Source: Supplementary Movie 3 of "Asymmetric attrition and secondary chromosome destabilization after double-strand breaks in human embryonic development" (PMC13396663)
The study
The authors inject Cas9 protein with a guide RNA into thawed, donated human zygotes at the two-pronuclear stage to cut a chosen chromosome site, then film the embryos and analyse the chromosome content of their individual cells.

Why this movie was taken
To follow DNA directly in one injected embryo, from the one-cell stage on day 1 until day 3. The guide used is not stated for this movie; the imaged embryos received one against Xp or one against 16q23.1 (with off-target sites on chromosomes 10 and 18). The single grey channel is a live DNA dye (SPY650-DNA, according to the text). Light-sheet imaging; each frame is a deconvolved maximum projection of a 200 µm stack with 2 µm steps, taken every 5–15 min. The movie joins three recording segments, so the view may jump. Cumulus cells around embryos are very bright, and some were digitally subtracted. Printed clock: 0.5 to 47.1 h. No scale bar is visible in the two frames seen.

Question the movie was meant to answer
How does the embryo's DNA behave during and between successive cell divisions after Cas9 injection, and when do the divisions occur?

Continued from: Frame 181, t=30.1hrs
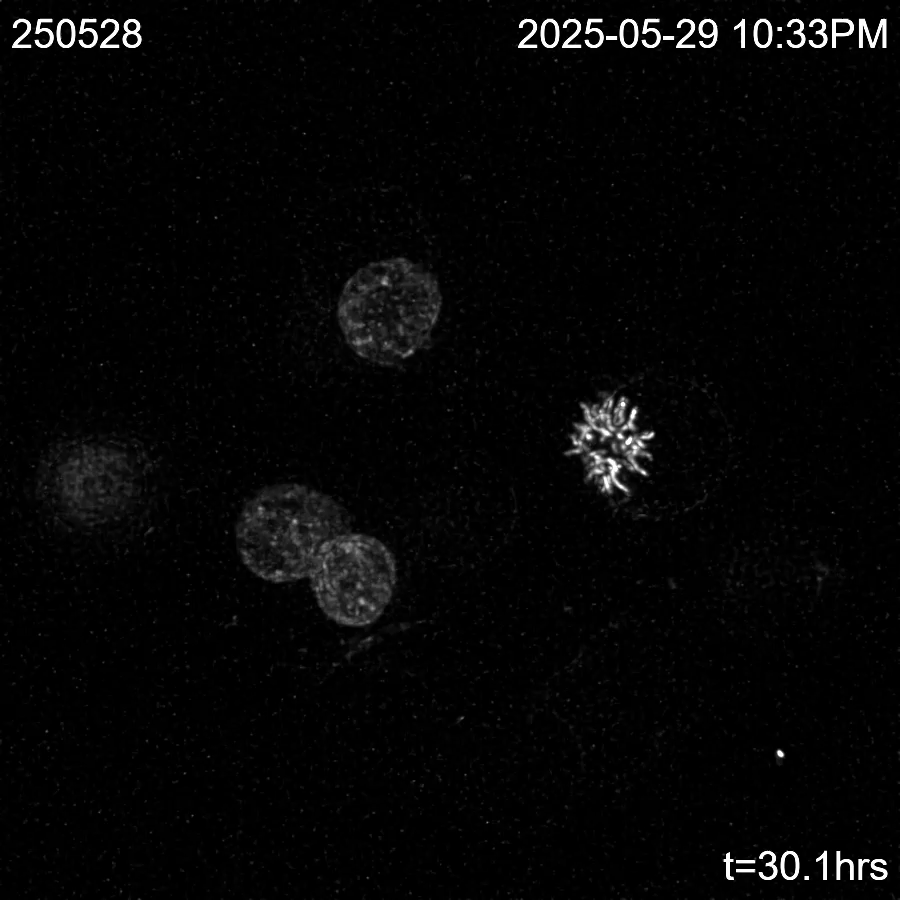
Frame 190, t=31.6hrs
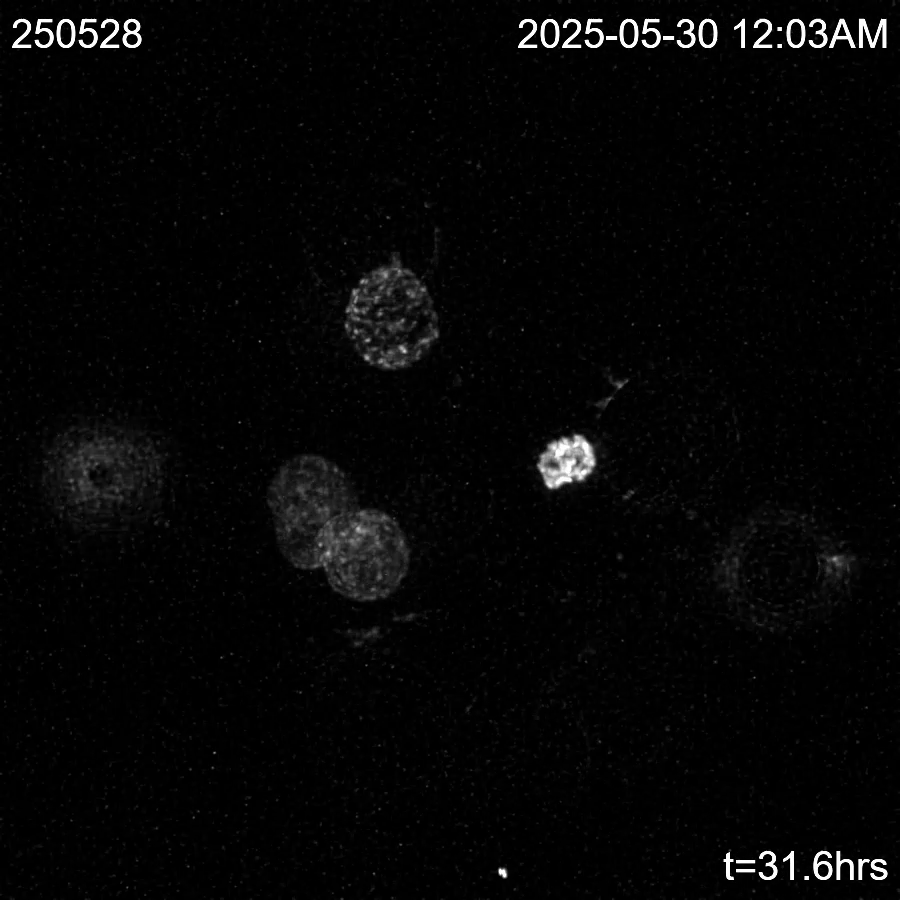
The leading blastomere has probably entered anaphase of its third mitosis, while its presumed sister is now in prophase. For at least an hour, the leading cell's chromosomes kept their radiating arms, and the rosette only tightened slowly as microtubule attachments presumably matured. Between 31.1 and 31.4 h the arms disappeared and the rosette became a smooth-edged, bright ring about three-quarters as wide. Abrupt cohesin cleavage would explain this: centromeres converge on the poles and arms trail along the axis. Only one mass is visible, so its partner probably lies beneath it in this end-on projection; until two sets separate, a collapsed metaphase remains possible, and laggards or bridges could be hidden.

The forked strand beside the mass lies on a faint curved outline already present at 30.1 h, so it is more likely surface material than a lost chromosome.

In the sister, netlike chromatin has resolved into distinct threads within an intact outline. A faint small body has lain just outside that nucleus since about 30.6 h, a possible micronucleus. The younger pair remains in interphase, and one again shows a side lobe, supporting persistent irregular nuclear shape.

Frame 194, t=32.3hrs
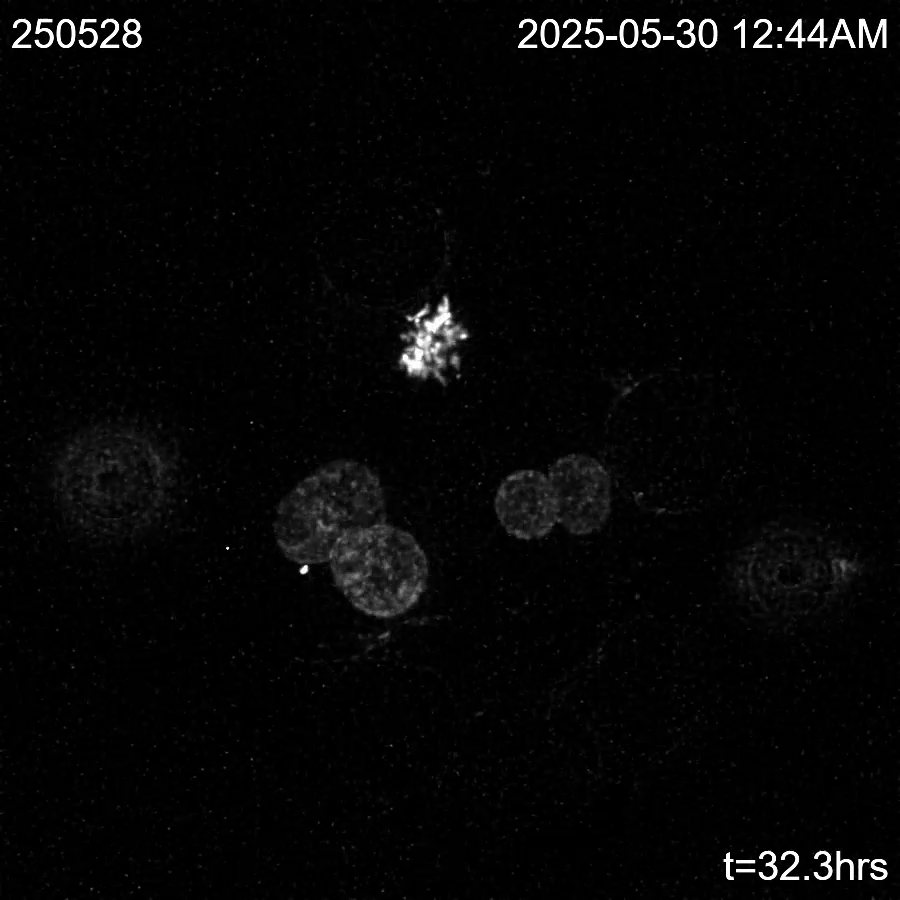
The leading blastomere has almost certainly completed chromosome segregation, while its presumed sister has entered prometaphase. In the leading cell, the bright ring had already dimmed and smoothed by 31.7 h, and by 31.9 h two overlapping round nuclei replaced it. They have since enlarged and slid partly apart in projection, which supports the end-on anaphase reading; chromatin decondensation and nuclear import probably drive the swelling. Their contact in projection does not mean they share a cell, but the dye cannot confirm cytokinesis. I see no separate micronucleus there.

In the sister, coarse prophase threads inside a round outline gave way to a compact cluster with projecting arms between 31.7 and 31.9 h, implying rapid envelope breakdown and spindle capture, roughly two hours behind the leader. The arms keep rearranging without a settled plate. The faint body outside this nucleus was still there at 31.7 h; at 32.1 and 32.3 h a small bright dot lies at that side of the cluster. A micronucleus whose DNA condensed with its cell's chromosomes but has not joined the spindle would look like this, though an unattached chromosome is possible.

The younger pair remains in interphase, one nucleus still lobed or indented, the other with coarser chromatin. The bright speck now beside them is the drifting debris seen earlier, not a micronucleus.

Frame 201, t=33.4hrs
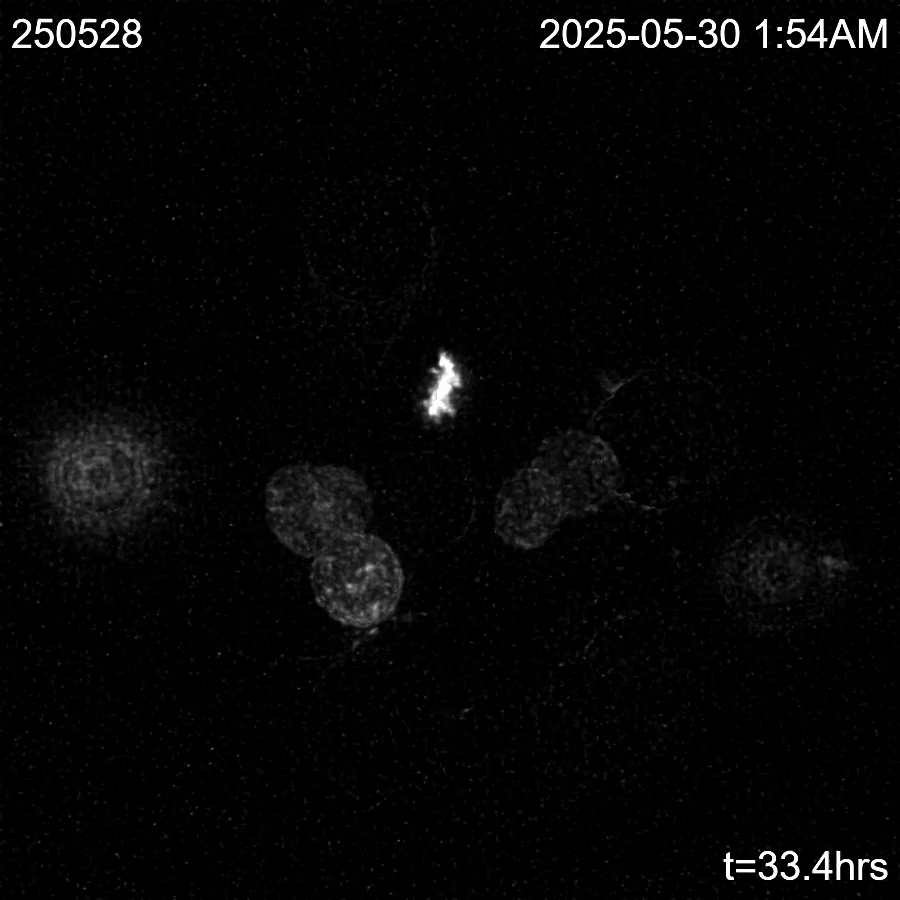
The sister blastomere has moved from prometaphase to metaphase of its third mitosis. Its scattered cluster with projecting arms drew into an elongated plate by 32.4 h and then narrowed only slightly, reaching about 60% of the prometaphase cluster's width by 33.4 h. Opposing microtubule pulls and chromosome-arm ejection probably align chromosomes at the spindle equator, seen here nearly edge-on. No separation has occurred roughly 1.5 h after envelope breakdown, so anaphase is still restrained, probably by the spindle checkpoint; the leading cell took similarly long. At 32.4 h the small dot outside the cluster sat as a close pair of dots against the plate, and by 32.8 h it could no longer be told from it.

The leading cell's daughter nuclei have enlarged and dimmed into netted interphase nuclei, overlapping before sliding partly apart in projection.

In the younger pair, the rounder nucleus now shows brighter internal strands and a sharper chromatin rim, possibly early prophase. Its partner remains indented, at times appearing as two adjoining bodies. The bright speck drifted well away from the nuclei and out of view, confirming it as debris.

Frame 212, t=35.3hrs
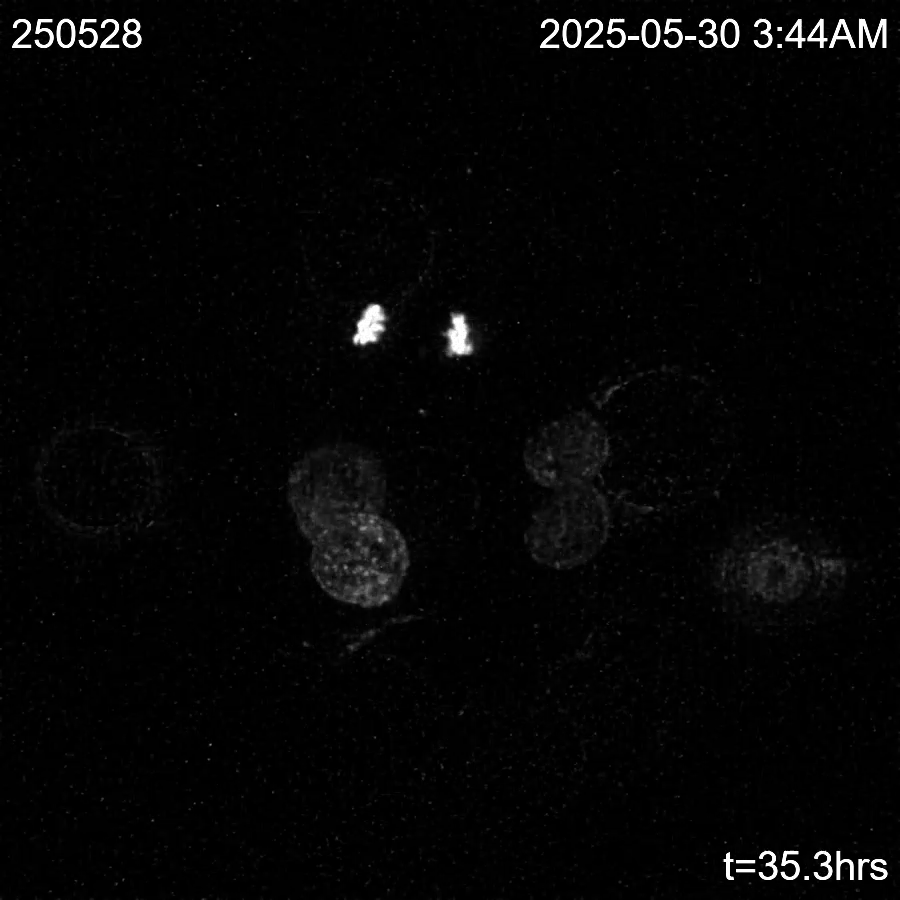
The late sister blastomere has released its metaphase arrest and segregated its chromosomes, which brings the embryo to six chromosome sets. Its plate held without splitting through 34.9 h, about three hours after envelope breakdown and longer than the leading cell seemed to need. At 35.1 h two parallel sets had already parted, and by 35.3 h they stood well apart, so cohesin cleavage and poleward pull began within ten minutes. The cause of the delay is unknown; unstable attachments are possible.

I see no bridge between the sets, but some DNA was probably left off the spindle. A small speck just beyond the plate's end at 34.9 h stayed there at 35.1 and 35.3 h, near the extended midplane and clear of both sets, as they moved away. An acentric fragment left at the equator would behave like this. It may be the dot that stood outside the cluster in prometaphase, though the plate hid it in between; whether a nucleus encloses it would help decide.

The leading cell's daughters remain in interphase, now lying end to end. In the younger pair, the rounder nucleus is still granular without clear threads, weakening an early-prophase reading, and its partner remains lobed or double-bodied.

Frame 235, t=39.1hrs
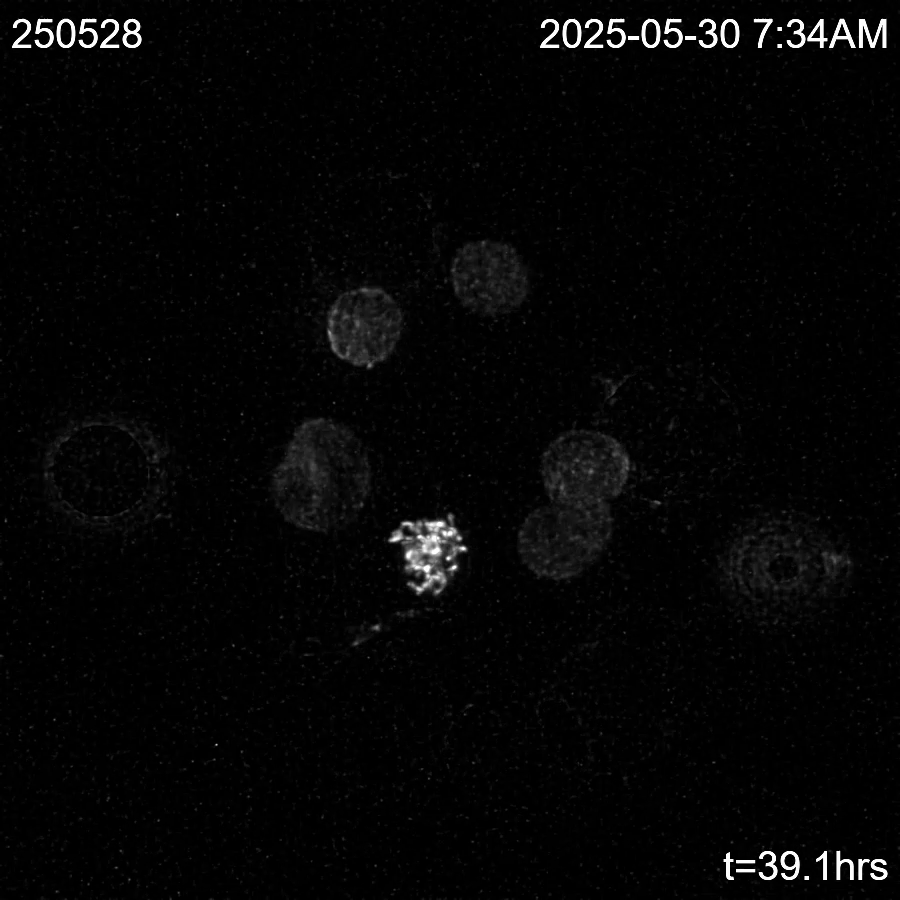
The rounder nucleus of the younger pair has at last entered its third mitosis. Its chromatin grew coarser from about 37 h and was thread-like within a round outline at 38.9 h. Ten minutes later a compact cluster of bright chromosomes with projecting arms has replaced it, implying envelope breakdown and capture by a forming spindle, hence prometaphase. This is about 18 h after the anaphase that made it, against roughly 10–13 h for the other lineage. A DNA-damage delay could explain that, but so could ordinary asynchrony. Its lobed partner remains in interphase.

The two sets separated at 35.3 h had become round nuclei by 35.9 h, then swelled and dimmed, so six chromosome sets persist. The equatorial speck did not join either set: it stayed between them at 35.4 h, then drew close to one new nucleus, lying just outside it as a small round body until 36.3 h. This makes it very likely a lost DNA fragment, probably enclosed as a micronucleus by one daughter cell. Afterwards it was mostly lost against that nucleus, which showed bright edge spots at times and, at 38.7 h, a speck just off its edge, probably the same DNA. The leading cell's daughters drifted apart and now overlap in projection, still in interphase.

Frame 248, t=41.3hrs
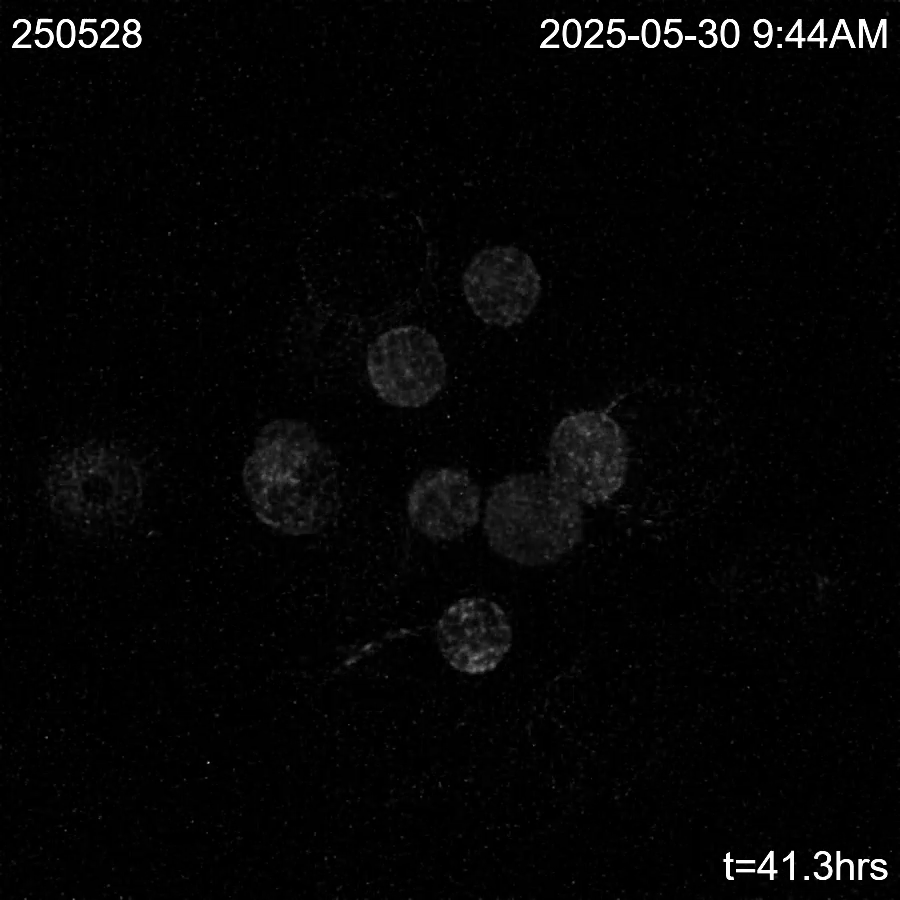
The rounder nucleus of the younger pair has completed its third mitosis, giving the embryo seven nuclei. Its chromosomes arranged into a rosette of radiating arms by 39.7 h, then contracted into a smaller, short-armed cluster at 40.1 h, either a tightened end-on metaphase or early anaphase. At 40.4 h the mass was two-lobed and smooth, and by 40.6 h two separate round nuclei had replaced it, so segregation and envelope reassembly took under an hour, without the long arrest of the late sister blastomere. They have since enlarged, dimmed and moved apart. One is fainter, perhaps because an end-on spindle placed it deeper; this need not mean less DNA.

A bright speck lay clear of the cluster at 40.1 and 40.3 h, and two faint specks sat between the new nuclei at 40.6 h. A lost fragment is plausible, but the track is too short to be sure. The body beside the late-sister daughter came back into view from 40.3 to 40.8 h, just off that nucleus, which supports a lasting micronucleus there.

The lobed partner looks more granular but has no clear threads, so it remains the only third mitosis outstanding.

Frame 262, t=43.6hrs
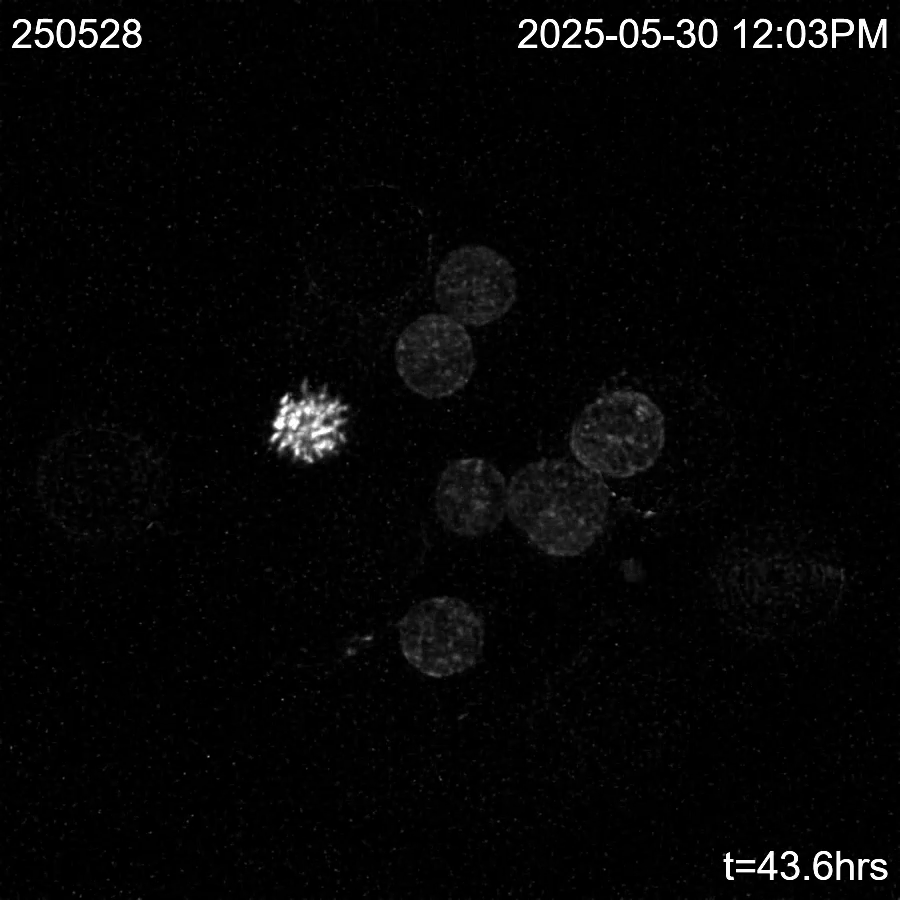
The last outstanding cell, the one with the lobed nucleus, has entered its third mitosis. Two adjoining bodies, one with denser chromatin, were still visible at 42.7 h, with streaky condensation. At 43.1 h distinct prophase threads filled a mostly round outline, and by 43.3 h a single ball of short, bright chromosomes with radiating arms had replaced it; it persists at 43.6 h without a plate. Envelope breakdown therefore fell within about ten minutes, and this is prometaphase, with microtubules probably still capturing chromosomes. No second cluster remains, so both bodies probably shared one cytoplasm and their chromosomes are entering a common spindle.

This comes about 22 h after the anaphase that formed the nucleus, over four hours behind its sister. A damage response or the abnormal nuclear architecture could have slowed it, but neither is shown.

The other six nuclei remain in interphase; the brightest has swollen and dimmed, consistent with continued decondensation. A small, faint round body has come into view since about 42.9 h, clear of the largest nucleus. It could be a micronucleus, but its origin is untraceable and debris remains possible.

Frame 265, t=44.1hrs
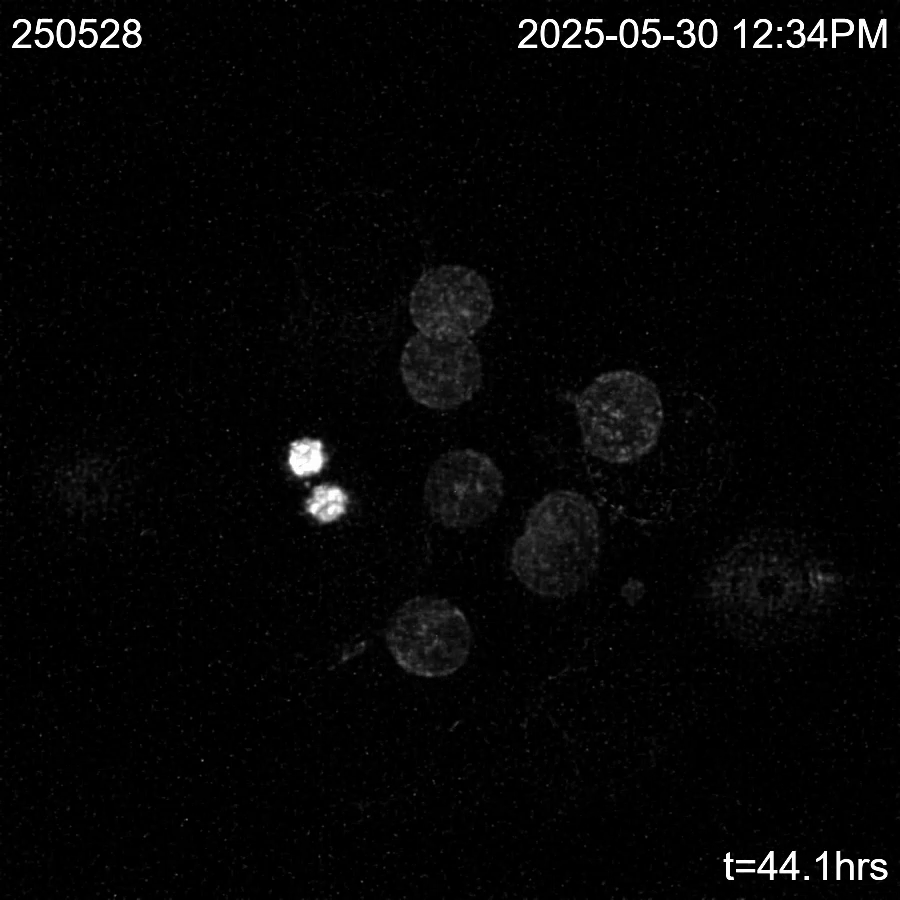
The last outstanding blastomere has segregated its chromosomes, completing the third round of mitoses and bringing the embryo to eight main chromosome sets. The radiating ball persisted at 43.8 h, drew into a narrower oval with shortened arms at 43.9 h (a tilted metaphase plate or very early anaphase), and by 44.1 h was two compact masses, consistent with late anaphase or telophase. Segregation thus came at most an hour after envelope breakdown: this cell's delay lay in interphase, not mitosis, unlike the late sister's long metaphase. Two similar-sized masses, with no third, indicate that chromosomes from both former bodies divided on one bipolar spindle.

A small dot lies between the new sets. It could be a lagging acentric fragment, but it appears only now; enclosure as a micronucleus would strengthen that reading.

The round body beside the largest nucleus persists, so it is not noise, and a micronucleus is plausible. That nucleus now looks elongated and indented, through rotation or reshaping.

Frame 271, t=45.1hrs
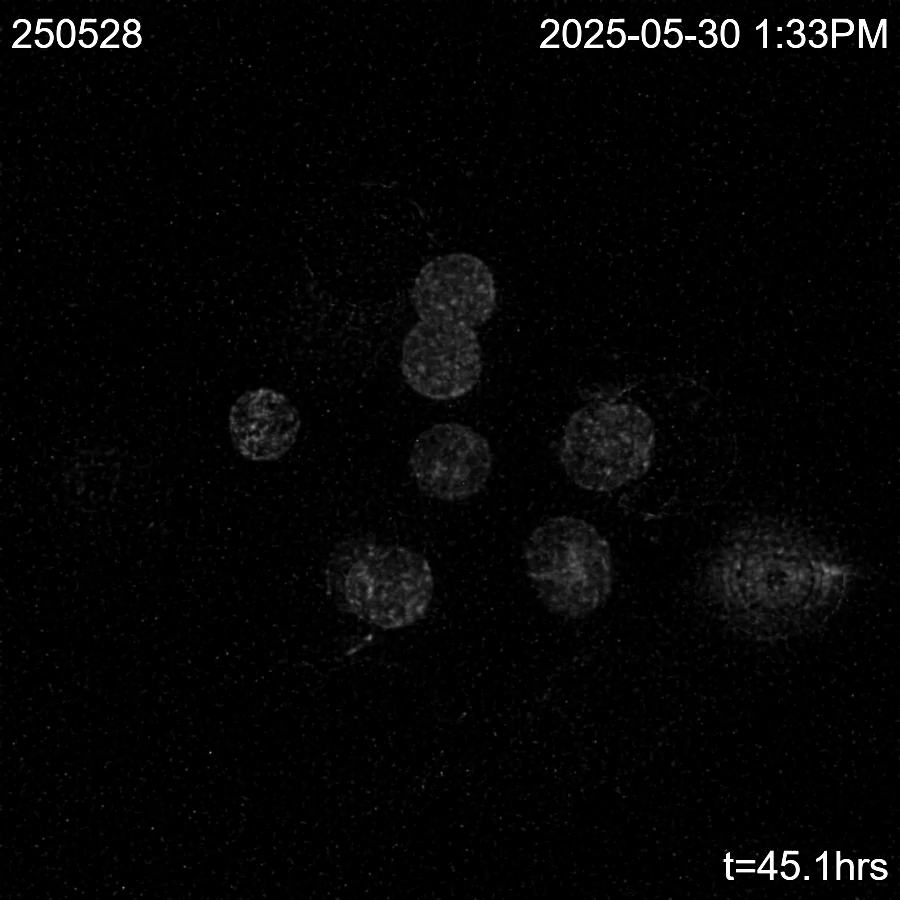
The last blastomere to divide has left mitosis and rebuilt two interphase nuclei, so the embryo still has eight main nuclei, consistent with an eight-cell stage. The compact chromosome sets moved apart and lost most of their intensity within about ten minutes. By 44.4 h they were round nuclei, and the clearer one has since grown by roughly a quarter to a third in diameter, opening into netlike chromatin around dark spaces; this is the same decondensation and probable import-driven swelling seen after earlier divisions. Its sister is dimmer and blurred, and by 45.1 h lies mostly hidden beside a neighbouring nucleus in projection. Probably it sits deeper; nothing indicates that it was lost or fused.

The dot between the sets is gone by 44.3 h and no micronucleus is resolved at either new nucleus, so a lagging fragment gains no support. The round body beside the largest nucleus is last seen at 44.4 h, leaving its identity open. That nucleus alternates between round and indented outlines and now shows bright internal streaks, perhaps envelope folds seen as it turns, without prophase threads.

